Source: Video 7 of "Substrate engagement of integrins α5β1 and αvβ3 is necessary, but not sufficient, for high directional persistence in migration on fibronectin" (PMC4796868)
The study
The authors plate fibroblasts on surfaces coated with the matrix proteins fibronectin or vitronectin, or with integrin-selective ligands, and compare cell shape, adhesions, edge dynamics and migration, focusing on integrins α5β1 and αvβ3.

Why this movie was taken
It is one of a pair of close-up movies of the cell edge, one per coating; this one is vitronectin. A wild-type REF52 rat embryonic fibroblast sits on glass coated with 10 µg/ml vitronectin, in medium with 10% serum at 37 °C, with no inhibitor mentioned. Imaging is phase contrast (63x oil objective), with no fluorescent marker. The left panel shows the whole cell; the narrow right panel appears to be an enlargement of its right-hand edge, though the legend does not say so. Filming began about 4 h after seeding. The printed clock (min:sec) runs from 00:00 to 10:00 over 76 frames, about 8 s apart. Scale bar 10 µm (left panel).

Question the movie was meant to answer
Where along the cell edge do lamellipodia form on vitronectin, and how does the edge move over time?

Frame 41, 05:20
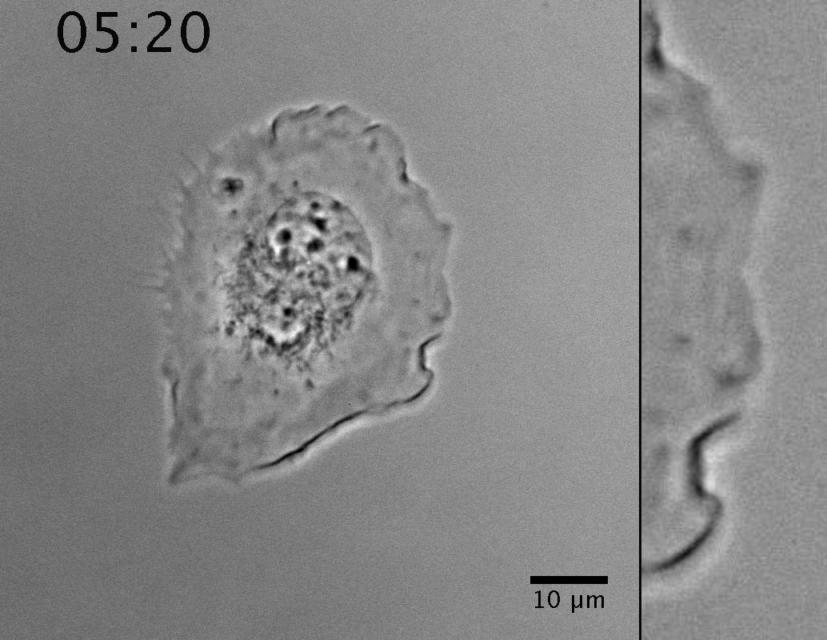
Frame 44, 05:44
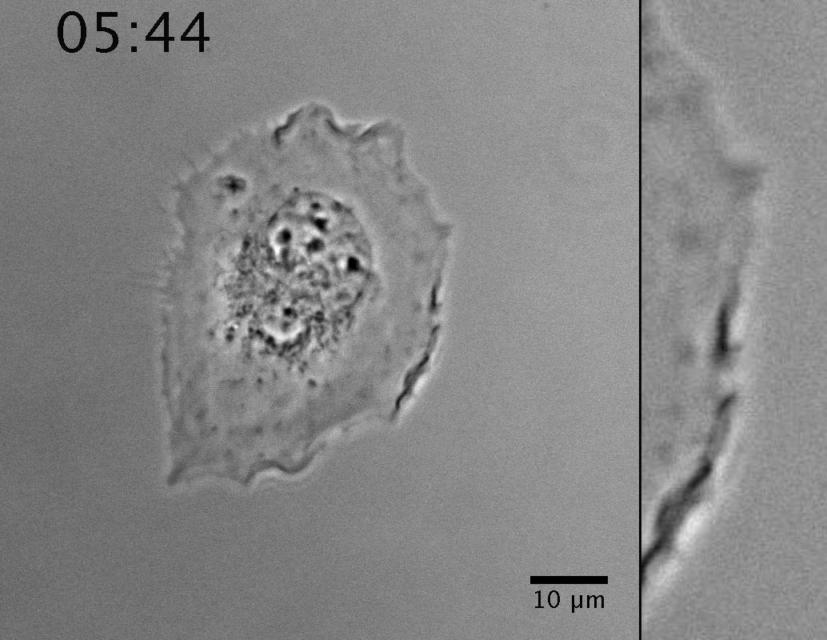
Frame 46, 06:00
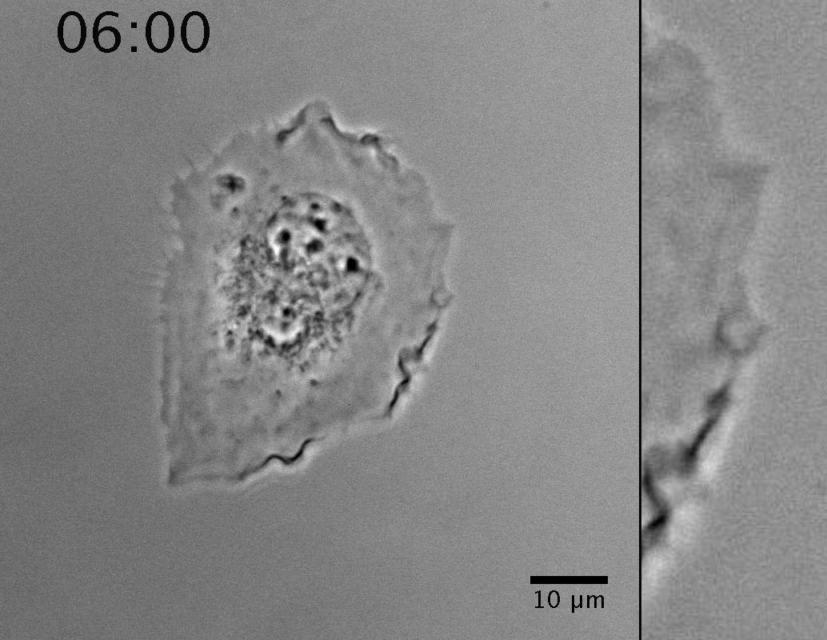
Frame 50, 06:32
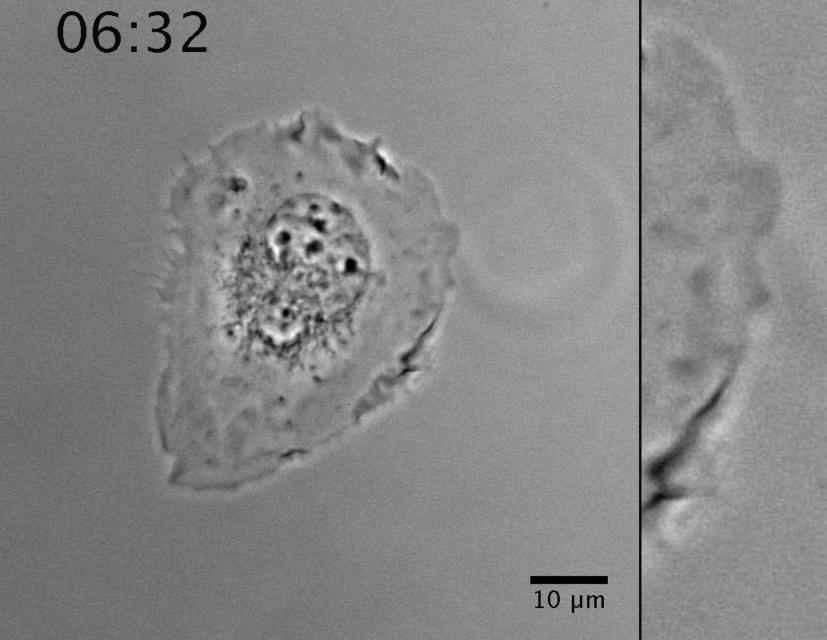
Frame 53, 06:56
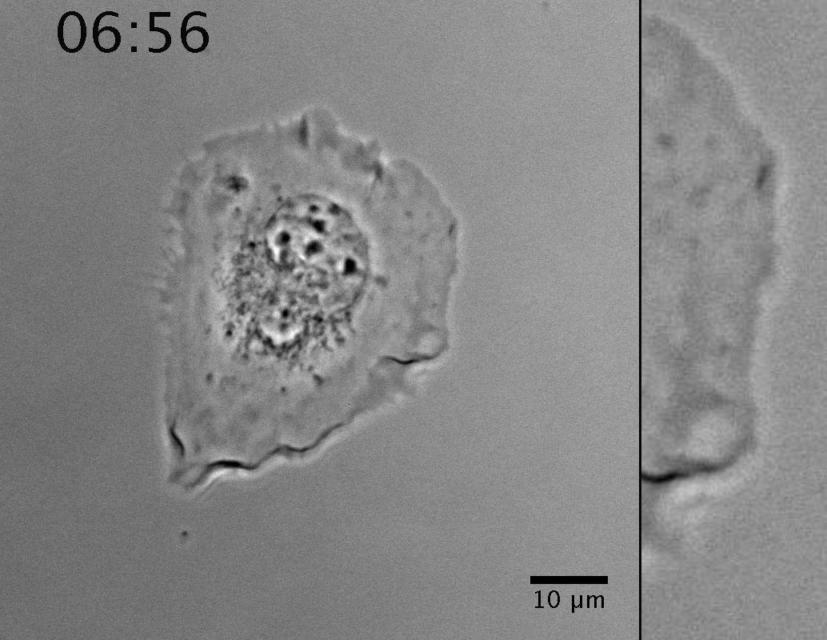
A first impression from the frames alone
One spiky sector advances persistently without long folds while other sectors mostly cycle. Seen: from about 05:20 flat sheet fills between the fine spikes, closes a V-shaped notch (08:16 to 09:12) and ends about 3 µm beyond its earlier outline. Side, lower and top patches gain 1-3 µm and lose it, mostly within about a minute. So one cell on one coating shows two edge modes together. Inference: spikes or their adhesions may secure new sheet. Alternatively, slower polymerisation there may simply let adhesion keep pace. Onset follows the long folds at 04:48-05:20, so membrane or actin released elsewhere might also feed the advance, but this is one coincidence.

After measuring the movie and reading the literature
Cell sheet refills gaps between its fixed spikes
On one side of one fibroblast on vitronectin, thin spikes stay fixed to the glass while, later, the flat cell edge creeps out between them with few folds, and at one corner it refills ground it had given up minutes before; whether the spikes cause this was not tested.

Limits first. This is one sector in one vitronectin cell. The movie has no adhesion or actin marker, spikes were not removed, and no second close-up vitronectin film exists here, so the cause is untested.

The observation holds. Between 05:20 and 10:00 the upper-left shoulder moved out 3.1 µm on average, kept 71% of its path as gain, and set back only 0.4 µm. Right, upper-right, bottom and lower-right sectors set back 1.4-2.3 µm with no real gain, and carried folds in 18-33% of samples against 1% here. A sliding window finds this only on that flank and not in the first five minutes. It is not stage drift: spikes outside the shoulder stay within a pixel while the nucleus moves 1.7 µm.

Two points change the reading. The pointed corner is a return: the sheet began there, had drawn back 2.6 µm by frame 20 leaving two fibres, and ran back along them from about frame 57 to about the old position. And the spikes are not a trigger: they stood five minutes with no net advance, when this flank was already nearly fold-free. In Video S6 the one spiky flank, a fibronectin rear, only retracts.

Does the sheet stop at the spike tips? Only in part. Of nine hand-marked tips, five lay within 1 µm of the final front, one was overrun, three were not reached, one of them at the corner where the automatic front failed. My earlier by-eye statement was too strong, because the outline drawn was the outer halo.

That spikes hold down new sheet is therefore plausible, not shown. The nearest paper, PMC4167701, reports in REF52 cells on fibronectin that the lamellipodium advances along filopodial shaft adhesions, pauses at their ends, and ruffles less beside them. In another vitronectin cell (Video S4) adhesions re-form at old sites, which the source text states. The main rival is a weak shift of the whole cell to the upper left, with loss at the lower right, which would explain the timing; the nucleus already drifted that way before frame 41. Staggered onset weakens the idea that folds elsewhere fed the advance.

The source describes vitronectin edges as ruffling and unstable, and Fig. 4G shows such an edge. I found no mention of a quiet sector. Return along retraction fibres is known after mitosis (PMC7614879), and return to visited ground in migration (PMC8257581). What remains new is small: a minutes-scale return in an interphase cell, seen once.

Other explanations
1) Weak whole-cell shift to the upper left: nucleus moves 1.7 µm left, lower right loses 1.6 µm as the shoulder gains 3.1. It could account for the timing and direction, with spikes incidental; but the nucleus was already drifting left before frame 41. About 35%, and not exclusive of anchoring. 2) Slower local polymerisation lets adhesion keep pace: not separable without actin flow; the low fold rate before frame 41 fits it. About 10%. 3) Membrane or actin released by folds at 04:48-05:20: staggered onset and continuing folds elsewhere argue against; <5%. 4) Stage drift or segmentation artefact: rejected by fixed spikes and raw kymographs. 5) Chance: one event in one cell; a longer film might show this shoulder fold back. Not excluded.

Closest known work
Nearest: PMC4167701 (opened, passages and a long section). Same: REF52 cells, lamellipodium advances along filopodial shaft adhesions and pauses at the distal end; ruffling reduced beside such adhesions. Differs: fibronectin, early spreading, new filopodia, adhesion labelled. PMC7614879 (opened, passages): daughters respread along retraction fibres into the mother's footprint; differs: mitosis. PMC8257581 (opened, passages): cells leave footprints that draw them back; differs: whole-cell paths on micropatterns. PMC4796868, the source: adhesions re-form at old sites on vitronectin over hours. Left as new: only the minutes-scale return of an interphase edge along fibres it had just left, with ruffling elsewhere in the same vitronectin cell, in 1 cell.

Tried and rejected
Segmentations of checks leaked (frames 66-72 invalid, a bright bead inflated the noise); replaced in a check. In a check, spikes at about 172-202 deg enter the mask on and off, so the left-corner value (+3.97 µm) is not used and the corner comes; the halo column there is not usable. Automatic spike-tip detection merged spikes and picked cell interior, so it is discarded; it also showed that the outline is the outer halo, with the dark band about 1.9 µm inside, so my earlier by-eye claim that the outline runs through many tips was too strong. Replaced by hand-marked tips against the sheet front. Stage drift rejected. Membrane-release idea not supported.

